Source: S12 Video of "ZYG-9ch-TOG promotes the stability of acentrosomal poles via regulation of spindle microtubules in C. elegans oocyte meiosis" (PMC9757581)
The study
The authors ask how oocyte spindles, which lack centrosomes, keep their poles. They study the microtubule-associated protein ZYG-9 (ch-TOG family) and its partner TAC-1, using auxin-induced depletion, fixed and live imaging, and fluorescence recovery after photobleaching (FRAP).

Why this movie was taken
It is a FRAP experiment on a Metaphase II spindle in a C. elegans oocyte; no auxin depletion is described for it. Green is degron::GFP::ZYG-9, tagged at its endogenous locus; magenta is mCherry::histone (chromosomes). Single merged panel. The polar body is on the left side of the spindle. The spindle pole on the left is photobleached with a 405 nm laser during the movie (methods: 5 repetitions of 100 ms); the other pole is not bleached. Spinning disk confocal; methods give images every 5-10 s. The printed clock runs from -10 s to 110 s; zero is presumably the bleach, though this is not stated. Scale bar 2.5 µm.

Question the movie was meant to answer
After one pole is bleached, what happens over time to the GFP::ZYG-9 signal there, and how does it compare with the unbleached pole?

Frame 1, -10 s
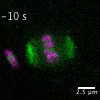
The oocyte holds a Metaphase II spindle that has two poles but no centrosomes to anchor them, so microtubules must be gathered and kept together by motors and microtubule-associated proteins. ZYG-9 is one of these. In other systems, its ch-TOG/XMAP215 relatives bind tubulin through TOG domains and speed microtubule growth. In C. elegans oocytes, however, losing ZYG-9 or its partner TAC-1 raises microtubule levels and destabilizes poles [PMC9851561], so its role here may not be simple growth promotion.

At this moment, presumably before the bleach, the spindle is bipolar and intact. The mCherry::histone-marked chromosomes are aligned in a plate midway between the poles, with no sign of anaphase separation. GFP::ZYG-9 is concentrated in two broad bands about 5.7 µm apart, fitting the wide poles of a spindle without point-like organizing centres. A diffuse pool, more than half as bright as the dimmer pole, fills the spindle between them. ZYG-9 is therefore enriched at poles but not confined to them. The pole facing the polar body, whose chromatin records the completed first division, is about 1.5 times brighter than the opposite one in its strongest part; this could be a real difference or spindle tilt relative to the focal plane.

A single image cannot tell whether ZYG-9 is a fixed part of the pole or constantly exchanges with a cytoplasmic pool. Bleaching the polar-body-side pole will test this: the laser destroys fluorescence while probably leaving the protein in place, so returning signal would mean unbleached ZYG-9 has arrived, while the other pole serves as the reference.

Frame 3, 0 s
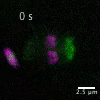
Between -5 s and 0 s the polar-body-side pole loses about 85% of its GFP::ZYG-9 fluorescence, having been steady over the preceding five seconds. So abrupt and local a loss fits the laser bleach rather than ZYG-9 leaving the pole; the protein is probably still there, but dark. The loss reaches well beyond the pole. Signal between the poles falls by about two thirds next to the bleached pole and by somewhat less than half on the far side of the chromosomes, so the spindle section as a whole loses nearly two thirds of its GFP. The laser's fringe, or darkened molecules already spreading through the spindle, could produce this gradient. The faint remainder at the pole could be unbleached molecules or the first new arrivals; one frame cannot separate these.

The opposite pole keeps its ZYG-9 at nearly the same brightness and size, which makes it a usable reference and gives no sign that ZYG-9 moved from one pole to the other. The chromosomes shift by about half a micrometre away from the bleached pole and now appear as two clusters, still unseparated, so the spindle has probably also turned or shifted through the focal plane. The aligned chromosomes give no sign that the bleach collapsed the spindle.

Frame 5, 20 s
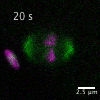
Unbleached ZYG-9 is rapidly replacing the darkened molecules at the polar-body-side pole, so ZYG-9 is a dynamic resident there, not a fixed scaffold. The GFP::ZYG-9 signal is about a quarter to a third restored by 10 s, spread broadly across the pole, and just over half restored by 20 s, when it forms a distinct band approaching the opposite pole's brightness. Binding places for ZYG-9 therefore remain available at the pole after the bleach.

The reference pole stays about as bright as at 0 s while the total signal in the spindle section rises by roughly three quarters. Bright molecules must therefore have come from outside this section, which favours capture from the cytoplasm over redistribution from the other pole, though spindle above or below the focal plane could also supply some. The dimmed region between the poles brightens too, and no front is seen moving out from the chromosomes toward the pole, but 10 s sampling could miss fast movement along the spindle. Spindle tilt may contribute, yet the steady reference pole makes it an unlikely explanation for most of the recovery.

Histone-marked chromosomes remain between the poles without anaphase separation, so ZYG-9 turns over while the spindle stays bipolar.

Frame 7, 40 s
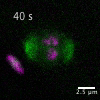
Unbleached ZYG-9 keeps accumulating at the polar-body-side pole, which by 30 s matches or slightly exceeds the reference pole and by 40 s is clearly brighter and broader, with its strongest signal near the outer edge. Compared with its own pre-bleach level, which was higher than the reference pole's, its brightest part is about 80% restored by 40 s. Most of the pole population is therefore exchangeable within tens of seconds, but a smaller immobile fraction cannot be excluded. Gains shrink with each 10 s step, as expected when arrival of bright molecules approaches balance with loss.

The reference pole becomes more diffuse and somewhat dimmer by 40 s. Dark ZYG-9 entering from the shared pool may contribute, but the polar body shifts by almost a micrometre relative to the spindle and turns by about 8°, mainly between 20 and 30 s. The oocyte's contents are thus moving, and a change in tilt or focus could exaggerate the reversal between poles.

The chromosomes remain between two poles whose spacing is little changed, with no anaphase separation. The oocyte thus maintains a steady pole while its individual ZYG-9 molecules come and go. The microtubules beneath are probably renewing as well: in C. elegans Metaphase I spindles, tubulin at the poles recovers with a half-time of about 4 s [PMC8225387]. A pole that persists is therefore probably a balance of gain and loss, not a set of long-lived binding sites.

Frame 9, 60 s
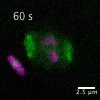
ZYG-9 at the bleached pole now appears near steady state, with bright molecules arriving about as fast as molecules leave. Its signal changes little in overall strength from 40 to 60 s, but gathers from a diffuse cap into a sharper band about 3.5 µm wide, still slightly brighter than the reference pole. The recovered ZYG-9 thus occupies a broad, flat pole, as expected for a spindle without centrosomes.

The reference pole also sharpens and regains the brightness it lost by 40 s. That weakens dilution by dark ZYG-9 as the main reason it dimmed, and points more to tilt or focus. The spindle does rotate: between 40 and 50 s its pole-to-pole axis turns by nearly 10° while the polar body barely moves. Both poles sharpening together therefore probably reflects this rotation, although real tightening of the poles cannot be excluded.

The gap between the two chromosome clusters widens slightly, but it lies across the spindle rather than along the pole-to-pole axis, and pole spacing stays near 5.7 µm, so this is not anaphase separation.

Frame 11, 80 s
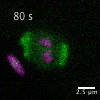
ZYG-9 exchange at the bleached pole appears to have reached a plateau: its GFP signal shows no sustained rise from 60 to 80 s. The reference pole brightens by about 15% over the same interval and, as a broad curved band, ends about equally bright. The slight excess at the bleached pole at 60 s has therefore closed because the reference pole gained signal. Focus or tilt probably explains much of this, though renewal of ZYG-9 throughout the spindle after its wide bleach may add to it.

Within the bleached pole, ZYG-9 becomes uneven by 70 s, and by 80 s it is strongest at the end farther from the polar body, with a thinner arm at the other end. Several microtubule bundles may converge unevenly across this broad pole, though tilt could produce the same pattern.

From 60 to 80 s both poles and the chromosomes drift together by about 0.5-0.7 µm toward the polar body's side, in two steps, while the polar body barely moves. The whole spindle is moving, perhaps through cytoplasmic flow or cortical pulling. It also turns slightly, but pole spacing stays near 5.7 µm and the chromosomes remain unseparated, so ZYG-9 turnover continues to accompany an intact metaphase spindle.

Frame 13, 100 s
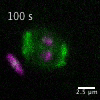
ZYG-9 turnover at the bleached pole holds at its plateau: its overall GFP signal shows no further rise from 80 to 100 s and stays close to that of the reference pole. A balance between binding and release explains this best, with little sign of a large population that cannot exchange.

Within each pole, ZYG-9's distribution keeps changing. The bleached pole evens out by 90 s and forms a straighter, fuller band by 100 s, while the reference pole narrows into a bright segment with one end curving inward. The earlier unevenness therefore did not mark a lasting bundle arrangement. Small shifts among microtubule bundles may contribute, but tilt is likely too, since the spindle chromosomes shrink and fade in this plane while polar body chromatin stays bright.

The spindle edges away from the polar body by 90 s, then partly returns, so it is wandering rather than travelling steadily. Pole spacing holds near 5.5 µm without anaphase separation.

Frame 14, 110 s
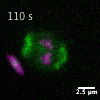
ZYG-9 remains in dynamic balance at the bleached pole to the end of the movie: its GFP signal stays comparable to the reference pole's, with no late climb or decline beyond frame-to-frame variation. Most recovery came within about 20-30 s of the bleach, so individual ZYG-9 molecules probably stay bound for seconds to tens of seconds, though merged single-plane images cannot give an exact rate or mobile fraction.

From 100 to 110 s, the bleached pole's band shortens and slants, while the reference pole spreads into a softer arc. The histone-marked chromosomes broaden again, reversing their shrinkage at 100 s, which supports tilt or focus as the main cause of these shape changes. Pole spacing is slightly shorter, near 5.3 µm, and could reflect the same tilt.

The chromosomes remain unseparated between two poles. The oocyte thus keeps its acentrosomal poles while ZYG-9 is replaced, probably from the cytoplasm; whether this turnover is needed for pole stability is not tested here.

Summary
The oocyte's Metaphase II spindle keeps two broad poles without centrosomes. ZYG-9 is enriched at both, with a diffuse pool between them. At -10 s the histone-marked chromosomes are aligned between the poles, and the pole facing the polar body carries the stronger GFP::ZYG-9 signal. At 0 s that pole abruptly loses about 85% of its fluorescence, as expected if the laser darkened ZYG-9 without removing it. The loss extends into the spindle between the poles, but the opposite pole keeps its brightness.

Unbleached molecules partly restore the signal by 10 s and form a distinct band by 20 s. The pole matches its unbleached partner by about 30 s, then is near a plateau from about 50 to 110 s. Signal in the whole spindle section roughly triples, to at least its pre-bleach level, without lasting loss at the reference pole, so ZYG-9 probably arrives from the cytoplasm. Meanwhile the spindle turns and wanders, but it remains bipolar and the chromosomes do not separate. The pole persists while its ZYG-9 molecules are replaced.

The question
GFP::ZYG-9 returns quickly to the bleached pole, with a half-time of roughly 15 s in this one spindle, and then stays equal to or slightly brighter than the unbleached pole. The frames at -10, 0, 10, 20 and 30 s show loss and recovery; those from 50 to 110 s show the plateau. The unbleached pole keeps its signal throughout, with a dip near 40 s and a later rise that probably reflect tilt or focus. In the companion movies, tubulin at an oocyte pole also returns within about 20 s, whereas ASPM-1 at an oocyte pole stays mostly dark for some 45 s and ZYG-9 at a mitotic centrosome is still well below its starting level at 80 s. Fast return is thus not simply what any bleached pole shows.

The movie answers clearly that pole ZYG-9 is dynamic, but only partly how completely it exchanges. The bleached pole began about 1.5 times brighter than its partner, and its brightest part plateaus at about 85-90% of its own starting level, so a small immobile fraction is possible. Rate and mobile fraction need corrected measurements from several spindles. The source of the arriving ZYG-9 is inferred.

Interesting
1. The polar body's chromatin carries a central signal in the GFP channel from -10 to 110 s. Simple bleed-through from mCherry::histone is unlikely to explain it all, because equally bright spindle chromosomes show much less of it just after the bleach. ZYG-9 on leftover microtubules or autofluorescence remain possible. Confidence is high that signal overlaps, low that it is ZYG-9. Imaging an untagged strain, separate channels and labelled tubulin would test this.

2. The pole-to-pole axis turns by roughly 25° in the image plane, and pole spacing stays near 5.7 µm until about 80 s, then falls to about 5.2 µm. The polar body turns only about 8°, mostly between 20 and 30 s, as it shifts relative to the spindle. In C. elegans Meiosis I, spindles shorten and then rotate at the approach to anaphase [PMC9851561]; here most turning precedes the shortening, so passive movement or tilt fits at least as well. Confidence is moderate for turning, low for true shortening. Longer three-dimensional imaging into anaphase, with and without dynein or APC/C activity, would test it.

3. The chromosomes change from a nearly continuous plate to two clusters with a central gap at 0 s, and their in-plane signal then falls by about half by 100 s while polar body chromatin stays bright. Six univalents form a pentagonal array when control Metaphase II spindles are seen end-on [PMC11222656], so the focal section is probably sliding through this array; individual chromosomes moving apart within the plate is less likely. Some bleaching of mCherry by the laser could add to the first drop. Confidence is moderate. Fast z-stacks with labelled kinetochores would distinguish these.

